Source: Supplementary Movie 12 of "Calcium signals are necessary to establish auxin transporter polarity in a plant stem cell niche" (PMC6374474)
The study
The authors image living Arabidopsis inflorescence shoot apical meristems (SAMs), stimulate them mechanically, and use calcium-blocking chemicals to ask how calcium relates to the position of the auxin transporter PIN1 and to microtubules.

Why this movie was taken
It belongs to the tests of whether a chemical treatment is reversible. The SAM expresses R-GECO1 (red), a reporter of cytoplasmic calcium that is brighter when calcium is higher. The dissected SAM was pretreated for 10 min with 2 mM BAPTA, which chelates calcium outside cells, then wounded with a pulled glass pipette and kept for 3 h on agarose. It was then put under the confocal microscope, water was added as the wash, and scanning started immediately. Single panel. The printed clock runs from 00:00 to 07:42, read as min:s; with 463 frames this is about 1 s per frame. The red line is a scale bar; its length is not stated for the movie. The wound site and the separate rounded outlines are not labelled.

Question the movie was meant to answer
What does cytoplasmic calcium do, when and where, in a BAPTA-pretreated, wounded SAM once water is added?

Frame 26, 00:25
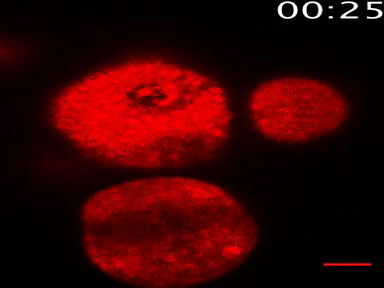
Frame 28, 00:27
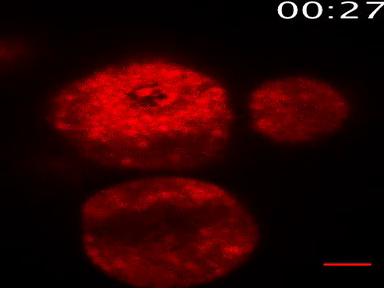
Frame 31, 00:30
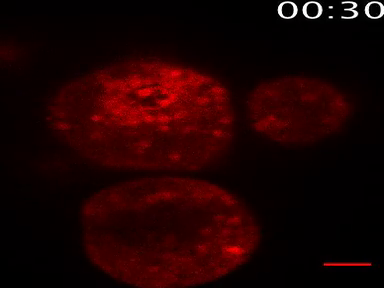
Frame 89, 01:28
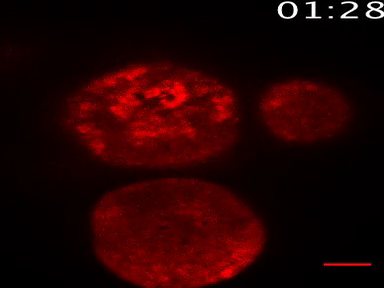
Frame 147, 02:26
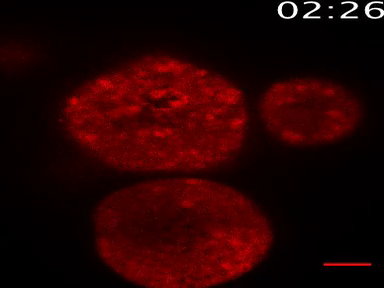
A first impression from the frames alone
The slow second calcium episode may run roughly outward from the wound, the reverse of the first wave. In the frames, the first wave starts on the dome flank facing the lower primordium and closes in on the hole. In the second episode the hole's border rises first (from about 00:47, top near 01:18). Tissue below the hole peaks near 01:40, the upper flank near 02:00, and the flank facing the lower primordium is still rising at 02:26. That flank recovered first from the wave, so recovery of excitability alone would predict that it fires again first. Inference: the apparently disordered mosaic may hide a slow outward recruitment, perhaps from a wound-derived signal or from wound-edge cells regaining access to calcium as BAPTA dilutes. A passage of about a minute is much slower than the first wave, so one tissue may carry two modes of spread.

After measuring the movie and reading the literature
Second calcium rise: no clear outward wave
In one wounded plant shoot tip, a second calcium rise after the wash began at 23 scattered spots, 19 of them away from the wound's edge, and one flank was late, so a smooth wave leaving the wound is not what is seen.

The test that would decide the cause, washing an unwounded meristem, does not exist: a reviewer asked for it and it was not done. What follows is the pattern in one meristem.

The first reader saw the second calcium episode begin at the hole and end at the flank facing the lower primordium, and proposed a slow signal leaving the wound.

The coarse order is there. The hole's border brightens at frames 47-53, although the outline shifts then too. Tissue below the hole peaks near 100, the upper flank near 120, the lower flank at 136-157. The lower flank had recovered first from the first wave, so early recovery alone predicts the wrong order.

A graded outward run is not seen. Of 23 separate foci, 19 start more than 16 pixels from the rim, and the first five lie 30-50 pixels away. Cells beside the rim lag behind cells 20-45 pixels out. Away from the lower flank, onset medians stay at 75-86 frames from 0 to 90 pixels, with rho 0.01-0.15 under five definitions. The same measurement finds the first wave's inward recovery (-0.63) and an invented 60-second outward spread (0.93).

Some measurements go the other way. Peak time keeps rho 0.42 with distance without the lower flank, the hole is among the best trial centres, and the earliest blocks lie nearer the hole than average. All five foci beyond 60 pixels appear late. The middle of the lower primordium leads the upper dome by about 13 frames, but two other neighbouring organs peak after it. So a weak centre-to-edge trend in build-up remains, and with a near-central hole it cannot be tied to the wound.

One comparable movie, the LaCl3 wash, shows a second rise entering from a flank and the periphery, with a weak trend (rho -0.25). A wounded, unwashed meristem (Movie 7) shows no second mosaic rise, and an unwounded one (Movie 1) has meristem-wide transients.

The paper already reports the second peak, shows this meristem's rim and mosaic in Supplementary Fig. 12, and ascribes the increases to washing. The wave returned in 9 of 19 BAPTA experiments, and legend and text disagree on CaCl2 or water.

My reading, at about 65%: scattered recruitment plus one late flank. The wash as its cause is inferred. The late flank, which a shifting optical section could exaggerate, is a weak lead.

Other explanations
1. Slow wound-derived outward signal (about 12%). For: rim early, peak rho 0.42 without the lower flank, hole among the best centres, two organs later than the dome. Against: skipped ring, 19 of 23 foci off the rim, flat onset, Movie 11. With a near-central hole, wound-to-edge and centre-to-edge order cannot be separated.
2. Later firing where the first wave ended earlier (about 13%). For: onset vs recovery rho -0.57 to -0.60; with distance in the rank model recovery keeps -0.33 to -0.44 and distance 0.10 to -0.03. Against: for peak time distance keeps 0.21-0.41 and recovery only -0.13 to -0.20; away from the lower flank rho is -0.21 by pixel, -0.30 by block.
3. Focus or section change as the main reason the flank seems late (about 10%). For: outline grows, flank amplitude 1.9-fold against 2.9-fold. Against: single-cell flashes and the mosaic are not focus. No depth data, so not testable.
4. Recovery of excitability alone, early recoverers first: rejected, opposite sign.

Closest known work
Nearest, opened: PMC6374474 (source). Same movie, two peaks and initiation away from the wound. Left as new: only the map of second-episode onset, in one meristem. It also reports oscillations taking about 8.8 times longer than mechanical waves to cover the same area, so two speeds in a meristem are reported.
PMC9586480 (opened in part): wounding triggers radial waves from the wound that slow, explained by amino-acid diffusion. This is the pattern proposed by the first reader; here onsets are scattered and there is a wash.
PMC3313898 (opened in part): four-fold dilution with water raises cytosolic calcium in rice cells, inhibited by BAPTA and LaCl3. Similar stimulus; no tissue, no spatial map.
PMC3629559 (not opened, listing): wound calcium flash in Drosophila embryos.

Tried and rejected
First registration failed and was replaced by threshold edges. Block correlation with distance (0.48-0.55) looked supportive; removing the lower flank cut onset to 0.23 but left peak at 0.42. The centre scan favours a centre near the hole and does not reject an outward order. First-wave onset as direction control was weak (-0.28; upper/sides -0.07) because the bright rim crosses threshold before the wave, so recovery was used instead. Movie 6 was opened: BAPTA without a wash, so no wash control. Not run: depth correction, single-cell segmentation, a synthetic spread shorter than 60 s.

